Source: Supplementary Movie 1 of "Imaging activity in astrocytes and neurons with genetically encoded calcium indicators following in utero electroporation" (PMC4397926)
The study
The authors build plasmids carrying GCaMP calcium indicators, with or without the red protein tdTomato, and deliver them to embryonic rat brains by in utero electroporation. A piggyBac transposase inserts the genes into the genome. They then image astrocytes and neurons in brain slices.

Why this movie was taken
It is an example of imaging with a GCaMP3 and tdTomato plasmid. It shows an astrocyte in an acute brain slice, filmed with a 60× objective on a two-photon microscope; no stimulus is described. Green is GCaMP3, brighter when calcium rises. The caption says it is Lck-tagged, which targets it to the plasma membrane; the main text names the plasmid without the Lck tag. tdTomato, a cytosolic marker, is co-expressed, but only green is seen in the first and last frames. Single panel, 99 frames, about 1.9 s apart, 0 to 182 s by the printed clock. Scale bar 25 µm. Brain region and rat age are not stated for this movie.

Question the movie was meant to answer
Does calcium change in this astrocyte without stimulation, and if so, where in the cell, how often and how far does each change extend?

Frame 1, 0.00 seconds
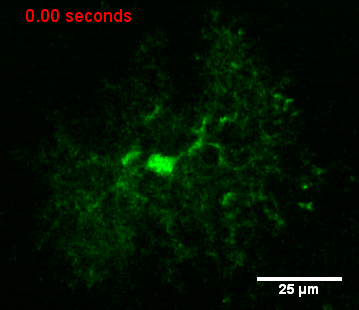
This is a single protoplasmic-type astrocyte, with a soma about 8 µm across, a few thick branches and a haze of fine leaflets filling a territory roughly 80 µm wide. In other work, such leaflets contact synapses, and branches may end as endfeet on vessels. Astrocytes barely fire electrically and signal largely through calcium, which is released from the endoplasmic reticulum via IP3 receptors, typically after G-protein-coupled receptors are activated, or enters across the plasma membrane. Pumps then clear it. Such rises can stay within one small process or spread through the cell, and they occur even when neuronal firing is blocked.

GCaMP3 brightens when calcium binds its calmodulin domain, so filming the unstimulated cell tests where spontaneous rises begin and how far they travel.

At this moment the soma is brightest, one branch extends from it and forks, and the leaflets are dim. This probably reflects indicator amount and cell volume in the optical section as much as calcium, so one frame cannot show which parts are active; it serves as the reference. The soma looks filled rather than rimmed, which fits cytosolic indicator better than a purely membrane-bound Lck form, though out-of-focus membrane could contribute. Isolated bright segments are probably branches crossing the focal plane, or local calcium rises already under way.

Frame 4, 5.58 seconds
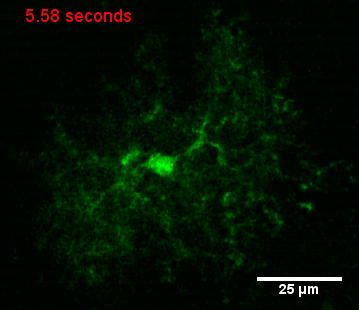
Calcium is probably falling back in three parts of the cell that were already active when filming began: the soma, the forked branch and one small process just beyond the fork. The roughly 5 µm segment of that process is about half again as bright as its later level for the first 2 s and has returned to it by 5.6 s. Over the same time the soma falls from about 23% to 10% above its later resting level, and the fork fades by a smaller amount. Clearance would rest on SERCA pumps refilling the endoplasmic reticulum and on plasma-membrane pumps and exchangers extruding calcium. GCaMP3 itself releases calcium within about a second, so a decline over several seconds mostly follows the calcium.

The bright structure beside the soma, on the side away from the fork, and the surrounding leaflets keep almost the same level, so neither bleaching nor a focus change explains falls confined to these parts.

Nothing is seen spreading from the segment toward the soma. Because the rises themselves came before filming, it is unknown whether soma, fork and segment shared one event or were active separately.

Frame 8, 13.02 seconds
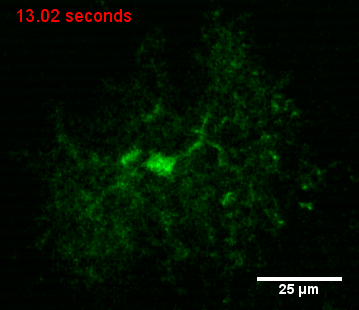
Calcium rises briefly at a branch point in a fine process about 13 µm from the soma, on the side away from the fork. A spot about 2 µm across, with part of the adjoining process, brightens by nearly 40% at 9.3 s within one frame interval, halves by 11 s and is gone by 13 s. A second patch, about 2–3 µm wide, in the leaflets beyond the soma on the opposite side, brightens by roughly 20% at 11–13 s. About 30 µm separates the two, and no rise is seen travelling between them or into the soma, so they look like independent microdomains, each perhaps driven by a local burst of store release or by calcium entry. Small processes have little volume, so a modest influx can raise calcium sharply, while buffers and pumps limit its spread.

The rest of the cell keeps its pattern at 9.3 s, so the brief spot is a local change rather than a shift of the whole cell.

The soma completes its slow fall and settles near its resting level by about 13 s, so the decline that began the movie lasted roughly 10 s. The fork also settles, with no new rise.

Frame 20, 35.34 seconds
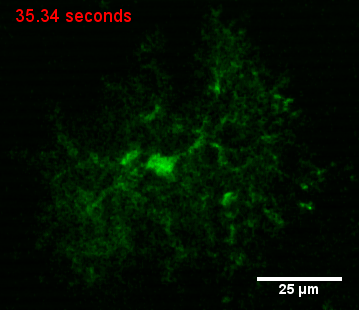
The astrocyte raises calcium at several separate sites in its fine processes while the soma stays steady. The patch about 22 µm from the soma falls back by 15 s, starts to brighten again at 24–26 s, peaks about 50% above its resting level at 33.5 s and is still bright at 35 s. A repeat at the same place, with onsets roughly 16 s apart, suggests a favoured release or entry site, whose stores or channels recover between rises. The second rise is stronger and longer than the first, at about 10 s.

A new spot appears about 28 µm from the soma, beyond the fork, with a thin stretch of process leading outward from it. It begins at 33.5 s and has doubled in brightness by 35.3 s, so its rise takes only a few seconds; its duration is still unknown. A cluster near the territory's edge also brightens around 24 s. No rise is seen travelling between these sites or into the soma, which supports independent microdomains.

The fork becomes slowly dimmer over this interval, most clearly in its outer arm, as its calcium probably settles to its lowest level so far. It takes no part in the patch's rise.

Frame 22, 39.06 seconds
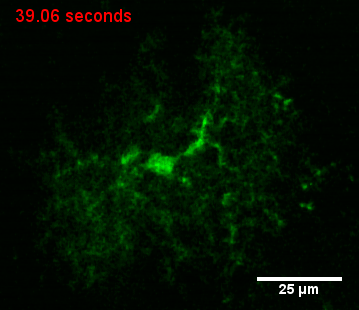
Calcium rises along the forked branch and runs inward, from its far end toward the soma. The spot 28 µm from the soma rose first, at 33.5–35 s; the outer arm's tip, about 20 µm out, brightens by 37 s while the stem stays dim; and by 39 s the arm and stem are bright together, to within about 8 µm of the soma. The order over about 5.5 s corresponds to roughly 3–4 µm per second, a pace that would fit calcium and IP3 sensitising neighbouring IP3 receptors in turn, although separate rises at staggered times could look similar at this frame rate. The spot beyond the fork dips at 39 s but stays well above its earlier level.

The soma does not brighten, so the spread stops short of it or is diluted in its larger volume. The curved arm also takes no part by 39 s, so the rise selects one of two arms at the fork.

The recurrent patch returns to its resting level by 37–39 s, ending a rise of roughly 10 s, and a new spot appears about 9 µm from the soma's centre. The structure beside the soma and the surrounding leaflets are unchanged, so a focus shift would not account for these separate changes.

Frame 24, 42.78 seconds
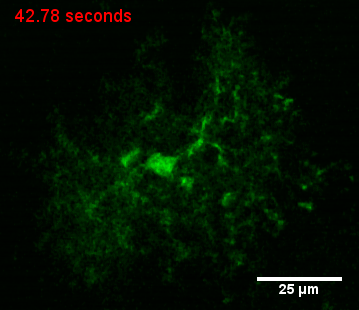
The forked branch peaks at 40.9 s and then lowers its calcium unevenly: the stem, about 80% above its resting level at 40.9 s, has fallen to 30% by 42.8 s, while the process beyond the outer arm stays about doubled in the spot 28 µm out. At the peak the active stretch reaches from about 8 to over 30 µm from the soma, and the curved arm joins weakly, rising by about 20%. Pumps could clear the stem in this time; the far end probably still receives release or entry, since it was the first part to rise and is the slowest to fall.

The soma shows no rise, so calcium from the branch has not reached it detectably.

A kinked process about 12 µm long beyond the fork also brightens, by a quarter at 40.9 s and a third at 42.8 s. It rises after the fork's outer arm, so it may be a neighbouring domain recruited late or an independent one.

The spot 9 µm from the soma strengthens over three successive frames, to more than twice its resting level, without joining the soma. It rose in the same frame as the stem, so the two may share a trigger although no bright link between them is visible.

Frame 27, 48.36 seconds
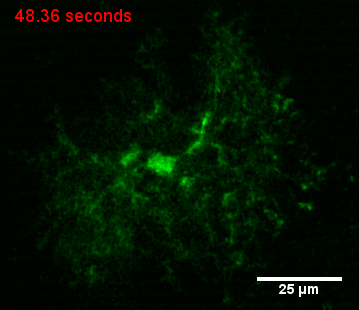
The astrocyte keeps calcium raised at several process sites and re-excites the outer part of the forked branch. The outer arm climbs again, from about 25% above its resting level at 42.8 s to 60% at 48.4 s, while the stem stays only 10–20% up. The spot 28 µm out holds at about double its resting level until 46.5 s and then halves. Calcium is therefore high distally and low near the soma, the same order as in the earlier rise, which suggests that this arm's outer end drives it.

The spot about 9 µm from the soma's centre stays at more than twice its resting level for the whole interval and has now lasted at least 9 s without entering the soma. Such a long plateau means that release or entry probably continues while pumps work against it, since an isolated brief puff should clear sooner. The kinked process beyond the fork strengthens to about 50% above its resting level at 46.5 s and has returned to it by 48.4 s, giving it a rise of roughly 6 s of its own.

The recurrent patch is at rest, and the soma stays steady throughout, so these several rises remain local to processes.

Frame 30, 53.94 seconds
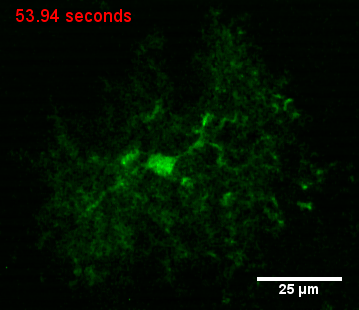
The forked branch fires a second time: calcium re-enters its stem at 50.2 s, when the stem reaches about 45% and the outer arm about 75% above their resting levels, and the stem has returned to rest by 52–54 s. The outer arm had been climbing since before this rise, so calcium again appears distally before the stem. This rise is smaller and shorter than the one at 39–41 s, and comes about 11 s after it. Stores that have only partly refilled would explain that, although a weaker trigger would too.

The spot 28 µm out has almost ended its rise by 50.2 s, after about 15 s. It therefore does not join this second firing, and the active part of the branch is shorter.

The spot near the soma stays more than doubled until 50.2 s and then begins to fall, to about 87% above its resting level at 53.9 s. This slow decline after a plateau of over 10 s fits fading release or entry while the pumps continue.

A fine process about 35 µm from the soma, near the territory's edge, starts a rise of its own at 50.2 s and is more than 50% brighter at 52–54 s. The soma stays steady, so nothing indicates a cell-wide rise.

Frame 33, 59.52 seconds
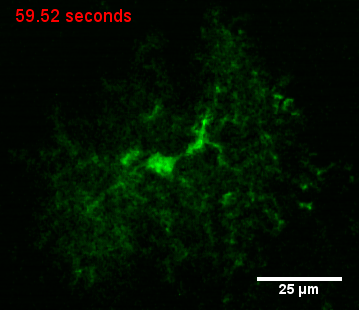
Calcium rises in the forked branch within a single frame interval. Between 57.7 and 59.5 s the stem and the outer arm both go from near rest or modestly raised to about 75% above their resting levels, and look wider over roughly 13 µm or more. Release of stored calcium through clustered IP3 receptors could fill the branch this quickly, but the source is not visible. The outer arm had stayed 20–30% raised since the 50 s rise, so this part of the cell may have been kept close to threshold.

The spot 28 µm from the soma begins to rise in the same frame, at about 40%, less than the arm. In the rise at 33–39 s it led by several seconds; now the whole stretch starts within 2 s, so no inward order can be resolved. The curved arm brightens by about 20% at 57.7 s, then less at 59.5 s, and takes little part.

The rise follows the 50 s one by about 9 s. The soma shows no matching rise, so the signal remains within the branch. The spot near the soma completes its fall by 57.7 s, giving it a total duration of about 17 s, and the fine process 35 µm out also returns toward rest. The recurrent patch is quiet.

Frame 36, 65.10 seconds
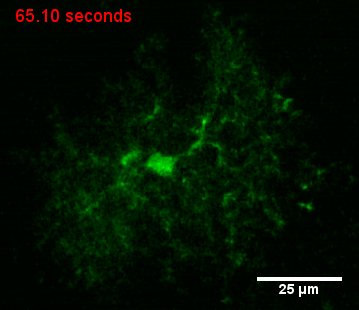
The forked branch clears calcium after its rise at about 59 s: its stem stays about 75% above its resting level through 61.4 s, falls to about 40% at 63.2 s and is back at rest by 65.1 s. A graded fall over about 4 s resembles pumps clearing calcium into the store and out of the cell.

Calcium meanwhile reaches the branch's other parts later. The spot 28 µm from the soma, at about 40% in the first frame, goes on to about 70% at 61.4–63.2 s, and only then falls, and the thin stretch of process around it brightens with it. The curved arm brightens by about a third at 61.4 s, roughly 2 s after the stem. This time the rise therefore runs outward, away from the soma, reversing the inward order seen at 33–39 s; staggered local releases could give the same order.

The outer arm falls less than the stem and keeps about a third of extra signal at 65.1 s, so its tip remains raised, probably because release there continues or because it clears more slowly. The near part of the kinked process is raised by about a fifth at 61.4–63.2 s and then returns. The soma shows no transient matching the branch, so the signal stayed within it.

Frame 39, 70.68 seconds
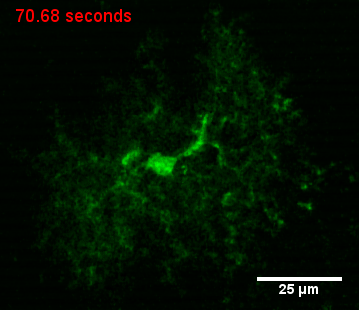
Calcium rises again in the forked branch, about 11 s after the 59 s event. The stem is at rest at 67 s, thickens around the fork point at 68.8 s, and by 70.7 s is bright from near the soma to the outer arm, over roughly 15 µm, at about 65% above its resting level. The first increase is 12–20 µm from the soma and the stretch closer to the soma follows within 2 s, so this rise starts near the fork and runs inward, perhaps with calcium or IP3 recruiting neighbouring release sites. A fourth rise at the same place, at spacings of 9–11 s, would fit stores that refill between releases.

The active stretch is different this time. The process beyond the outer arm and the spot 28 µm out stay close to rest, whereas they took part strongly at 39 and 61 s, so the distal end is not needed to start the branch. The curved arm does not respond.

A small broken curve next to the soma also becomes visible at 70.7 s, as a separate process there starts to brighten. The soma itself is still at rest, although the bright stem now extends almost to it. The recurrent patch shows no rise.

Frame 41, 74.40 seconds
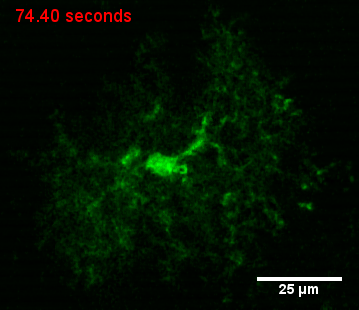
Calcium rises in a small loop-shaped process attached to the soma, in the strongest local event so far. At 70.7 s the loop is only a faint, broken curve; by 72.5 s it is a bright ring about 3 µm across around a roughly 1 µm dark centre, joined to the soma by a short stalk, at nearly three times its resting level, and it is slightly brighter still at 74.4 s. The structures around it keep their shape and brightness, so this is a change in the loop itself. Its tiny volume would let a modest entry or store release raise calcium sharply.

In other work, astrocyte processes form such loops, some of them closed rings (PMC7170846); what this one surrounds is unknown.

The soma now begins to respond. By 74.4 s it is about 16% brighter, more in the half facing the loop and the stem than in the far half. The stem's link to the soma brightens in the same frame, two frames after the stem filled. Calcium or IP3 is therefore probably entering the soma from the branch, the loop or both; the two routes lie too close together to separate. The outer arm is already dimming while the stem stays bright, so the branch rise is moving inward. The spot 9 µm from the soma, next to the loop, rises again by about 40%.

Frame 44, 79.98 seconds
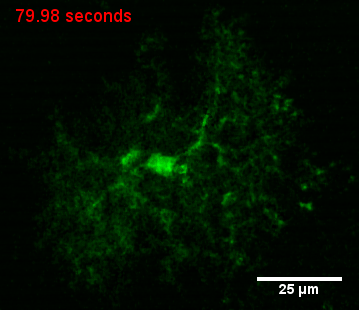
The soma reaches a calcium peak of about 20% above its resting level at 76.3 s, with the whole cell body involved and its periphery strongest, and returns close to rest by 80 s. This is a somatic transient of roughly 5 s. It follows the loop's rise by about 4 s and the stem's by about 6 s, as expected if calcium or IP3 reached the larger soma from its processes, though a release within the soma triggered by the same input is possible. The smaller percentage change fits the soma's greater volume and high resting signal.

The forked branch clears the calcium of its 70 s rise: its stem falls from about 60% at 74.4 s to 25% at 76.3 s and to near rest by 78 s, first along the outer arm and last at the soma end.

The loop falls far more slowly, from about three to two and a half times its resting level, so release or entry there probably continues. The spot beside it, 9 µm from the soma, holds a 40–50% rise throughout.

The spot 28 µm from the soma rises again, by about 45% at 80 s, with a thin process linking it to the outer arm. It now rises as the stem falls, so it can act as a separate microdomain. Nothing suggests that the somatic rise spread out into the leaflets.

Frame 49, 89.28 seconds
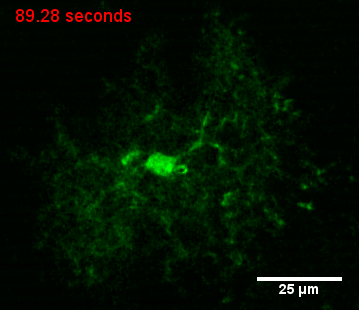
Calcium rises a second time in the loop and then in the soma. The loop falls slowly to about 2.4 times its resting level by 85.6 s, climbs again at 87.4 s, and is a bright ring joined to the soma at 89.3 s. The soma is at rest at 87.4 s and about 20% brighter one frame later, across the whole cell body and most strongly at its edges. The loop again leads the soma by about one frame, as it did at 72–76 s, which supports calcium or IP3 passing from this process, or a shared trigger that acts on the small process first.

This time the forked branch is quiet. Its stem and arms stay at or below their resting level from 82 s to 89 s, so the branch is not needed for the soma to respond; the loop alone is enough, or the soma starts its own release. This strengthens the link between loop and soma over the link between branch and soma.

The spot 9 µm from the soma returns to rest by 85.6 s although the loop next to it stays bright, so the two adjacent sites are separate compartments. The spot 28 µm out falls back to rest between 82 and 84 s. The recurrent patch shows no clear rise, and nothing travels outward from the soma into the branches.

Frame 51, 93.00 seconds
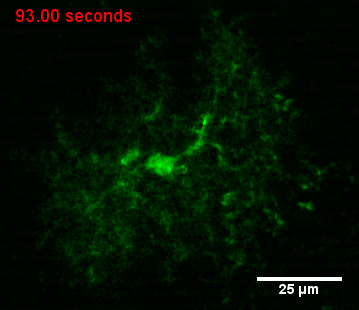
Calcium rises again in the forked branch at 93 s, about 22 s after its last rise, while the soma and loop are clearing theirs. At 91 s the stem is still at rest, apart from a slight increase toward the outer arm's tip; by 93 s the outer arm is about 60% and the stem about 35% above their resting levels, with the branch bright over about 15 µm. The outer arm is ahead of the stem, so the rise again starts away from the soma. The curved arm does not brighten. Restriction to one arm fits local store release. The longer gap than the earlier 9–11 s may mean that stores or receptors needed more time to recover after the repeated firing before, but one interval cannot show this.

The soma falls from about 20% to 4% above rest between 89.3 and 93 s, a decline over about 4 s. The loop drops from nearly three to less than two times its resting level over the same frames and now appears as a faint, broken ring. Their joint fall would fit pumps clearing a shared rise.

Fork and soma move in opposite directions here, so they act as separate calcium compartments even though the stem connects them. The recurrent patch shows no clear rise.

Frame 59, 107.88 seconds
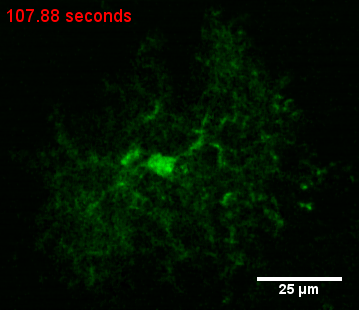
The forked branch holds raised calcium for about 11 s and then clears it abruptly. Its stem stays 25–60% and its outer arm 40–70% above rest from 93 to 104 s, with some flicker, and the process beyond the arm joins in; all of them are back at rest by 106 s, within one frame interval. A plateau this long would need release or entry to continue against the pumps, and its sudden end along the whole branch suggests that release stopped everywhere at once, after which pumps cleared a thin structure within 2 s. The curved arm takes no part.

Calcium also rises near the territory's edge. A fine process about 35 µm from the soma more than doubles its signal at 96.7 s and is back near rest within about 4 s; it is the same process that was active at 50–54 s. A cluster of radiating processes about 45 µm from the soma, spanning about 7 µm, then rises by roughly 60% at 98.6–102 s, and is almost at rest by 104–106 s, leaving bright points. No signal is seen crossing between these sites and the branch, which fits independent domains.

The loop stays about 50–85% above the level it had before its first rise, without a new peak, and the soma stays at rest.

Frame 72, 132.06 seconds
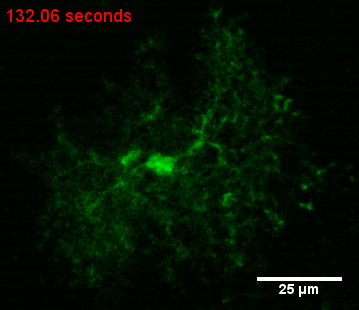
The astrocyte shifts its activity to small sites in the outer territory while the fork and soma rest. A fine process about 36 µm from the soma, near the edge beyond the fork, brightens within one frame at 113.5 s to nearly twice its resting level. It peaks at 117–119 s, fades gradually to about 50% at 126.5 s and is near rest by 128 s, over a stretch of only about 2 by 3 µm. Such a long, confined plateau would need continued release or entry against the pumps.

A second patch, about 30 µm from the soma and 3–4 µm wide, starts at 119 s, doubles its signal by 124.6 s and is gone by 130 s. It lies some 35 µm from the first site and rises more slowly, and no signal crosses between them, so they look independent. The 35 µm process that was active at 96.7 s also rises briefly, by about 60%, at 109.7 s.

The fork stays at its resting level through 128 s. At 130–132 s the thin process continuing beyond its outer arm brightens by about 40–50%, without the stem. The loop stays roughly 50% above the level it had before its first rise, and can still be seen as a faint ring at 130 s, so it probably remains slightly active. The soma stays steady, and nothing suggests a cell-wide calcium wave.

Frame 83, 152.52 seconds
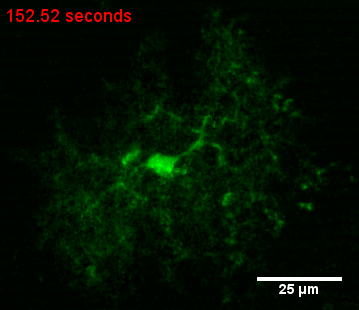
The astrocyte raises calcium at several distant sites within about 10 s, then again in the loop and the soma. Leaflets about 42 µm from the soma, beyond the fork, brighten by about 60% at 134–136 s and fade over the next 10 s. The recurrent patch 22 µm out rises for a third time, by about a quarter, at 136–138 s. The edge cluster 45 µm out repeats its earlier rise at 139.5 s. A fine process about 20 µm from the soma, on the side away from the fork, builds up from 134 s to a peak near 80% at 141.4 s and is nearly at rest by 145 s. These sites peak in sequence but lie too far apart, with quiet leaflets between, for one visible wave; a shared input or coincidence are both possible.

The loop rises to nearly double its resting level at 136–138 s, followed by a weak somatic rise of 7–9% at 137.6–141.4 s, and then falls below its earlier plateau by 141–149 s. It rises again at 150.7 s, together with a fine process about 15 µm from the soma that doubles its signal. The soma follows, about 15% brighter at 152.5 s, so the loop once more leads the soma by one frame. The fork shows no comparable rise.

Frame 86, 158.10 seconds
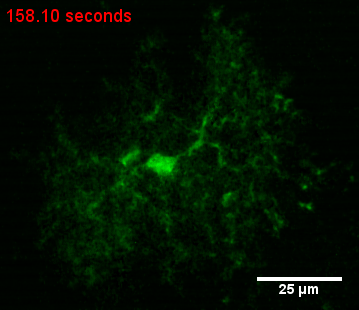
The soma has its clearest calcium transient here: it goes from about 15% above rest at 152.5 s to a peak of about 23% at 154.4 s, is still near 19% at 156.2 s and falls to 6% at 158.1 s. The rise takes in most of the cell body, strongest at its edges, together with a short stretch of process just beside it that stays raised to 156 s. It lasts about 6 s.

The loop is still about 80% raised at 154.4 s, although its ring is now blurred against the brightening around it, and falls over the next 4 s, to about 45% at 156.2 s and near rest by 158.1 s. Loop and soma therefore clear together, the loop having started one frame earlier, as in the earlier pairs. Calcium or IP3 passing from the loop into the soma would fit, as would a common trigger, with the small loop responding first.

The fine process about 15 µm from the soma that rose with the loop returns nearly to rest by 154.4 s, so its event was brief, under 4 s.

The fork's stem stays near rest, and neither arm joins the somatic rise. By 158.1 s the thin process continuing beyond the outer arm brightens by about 70%, which is a new distal rise and not a signal arriving from the soma, because the stem between them is quiet.

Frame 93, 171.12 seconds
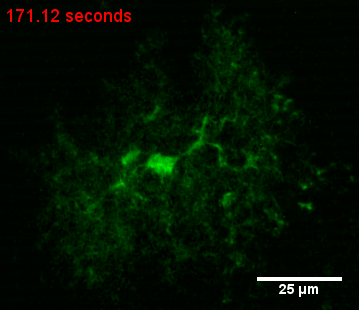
Calcium first rises beyond the fork and then at two new process sites, while the soma returns to rest. The process extending past the outer arm, about 25 µm from the soma, is 70–90% brighter from 158 to 162 s; the stem follows with a small rise of about 25% at 160–164 s, so some calcium may have run inward once more. Both are near rest by 167 s.

A star-shaped junction of fine processes, about 4–5 µm across, lies beyond the fork's curved arm, roughly 25 µm from the soma. It shows a weak first rise at 158–164 s, then brightens strongly from 167 s to about double its resting level at 171 s. A thin process linking it to the curved arm brightens at 171 s, but only by about 15%. Calcium could be moving inward from the junction, but the curved arm itself barely changes.

The branch point about 13 µm from the soma on its far side rises from 169 s, one frame after the junction, to nearly 30% at 171 s. It is where the spot appeared at 9.3 s, so it is probably a favoured release or entry site.

The sites are about 40 µm apart with no visible signal crossing between them, so their closeness in time is either coincidence or a shared input.

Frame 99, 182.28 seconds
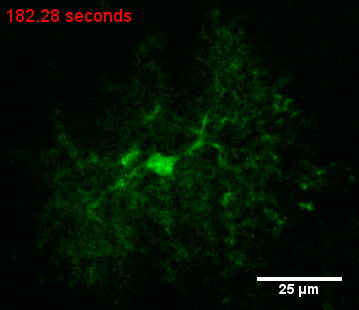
The astrocyte holds calcium high at the star-shaped junction beyond the curved arm and lets it fall only at the end. The junction stays 70–100% above rest from 169 to 180 s, a plateau of about 11 s, and has dropped to about 30% in the last frame. That resembles the sustained rise and abrupt end of the forked branch at 93–106 s and would need release or entry to continue against the pumps until it stops. Its link to the curved arm clears again at 176.7 s, but the arm itself hardly changes, giving little support for calcium moving inward.

The far-side branch point peaks near 40% at 173 s and declines slowly to about 20% by 182 s, over a stretch of about 5 µm. Its rise at 9.3 s lasted only about 4 s, so one site can give both brief and sustained events. The soma stays at rest.

Over three minutes, this cell shows about thirty local rises at some seventeen process sites, mostly 2–8 µm in extent and lasting from 2 to about 15 s, with the forked branch active over as much as 25 µm. The soma has a few modest transients, each after a rise in the loop attached to it except the one already under way at the start. No wave crosses the whole cell.

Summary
This unstimulated astrocyte raises calcium mostly in small process domains, with a few modest transients in its soma. In astrocytes generally, store release through IP3 receptors or entry across the plasma membrane raises calcium, and pumps clear it; both sources contribute to spontaneous microdomains (PMC8216559). Small process volumes favour sharp local rises.

The forked branch rose at 39–41, 50, 59–63, 70–74 and 93–104 s. The first ran inward, from a spot 28 µm out toward the soma, at roughly 3–4 µm per second; the third reached that spot last. A loop attached to the soma nearly tripled its signal at 72.5–74.4 s, recovered slowly, and rose again at 89, 137 and 150–154 s. The soma followed each time, by up to about 23%, with peaks at 76, 89, about 141 (weak) and 154 s; another somatic rise was already falling at the start. Fine processes elsewhere, up to 45 µm from the soma, rose independently. No wave crossed the whole cell.

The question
The movie answers yes. Calcium changes without stimulation, about thirty times at some seventeen process sites in three minutes within this one optical plane, and about five times in the soma. Most rises extend 2–8 µm and last 2–15 s; the forked branch was active over as much as 25 µm, and the loop stayed partly raised for about a minute. Individual sites rose one to five times.

The forked branch is bright at 70.68 s and at rest at 107.88 s, and this is a calcium difference. The first and last frames look similar overall, but the soma is about 20% brighter in the first. Because structures between the active sites kept their brightness and pattern, focus shifts explain little, although tdTomato is not visible as a direct reference. The counts are approximate, and weak leaflet events are probably missed. The source, store or entry, is not shown.

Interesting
1. The loop leads the soma. In all four pairs the loop brightened one or two frames before the soma, once while the forked branch was quiet. Calcium or IP3 may pass from this process to the cell body, or one trigger may reach the small compartment first. The order is fairly well supported; the cause is a guess. Faster imaging, or uncaging IP3 in the loop, would test it.

2. Some sites recur and some hold. The forked branch fired four times at 9–11 s spacing, then after 22 s with a plateau of about 11 s that ended within one frame along the branch. Store refilling and receptor recovery could set this rhythm. Confidence is moderate for recurrence, low for the mechanism. IP3-receptor block or removal of external calcium would separate them.

3. The loop, about 3 µm across with a dark centre of roughly 1 µm, resembles the process loops described in living slices (PMC7170846), where the typical opening is smaller. It might enclose a neuronal element. The shape is convincing, the partner unknown; labelled neurites or correlative electron microscopy would identify it. The soma looks filled, which favours cytosolic indicator but does not prove it.

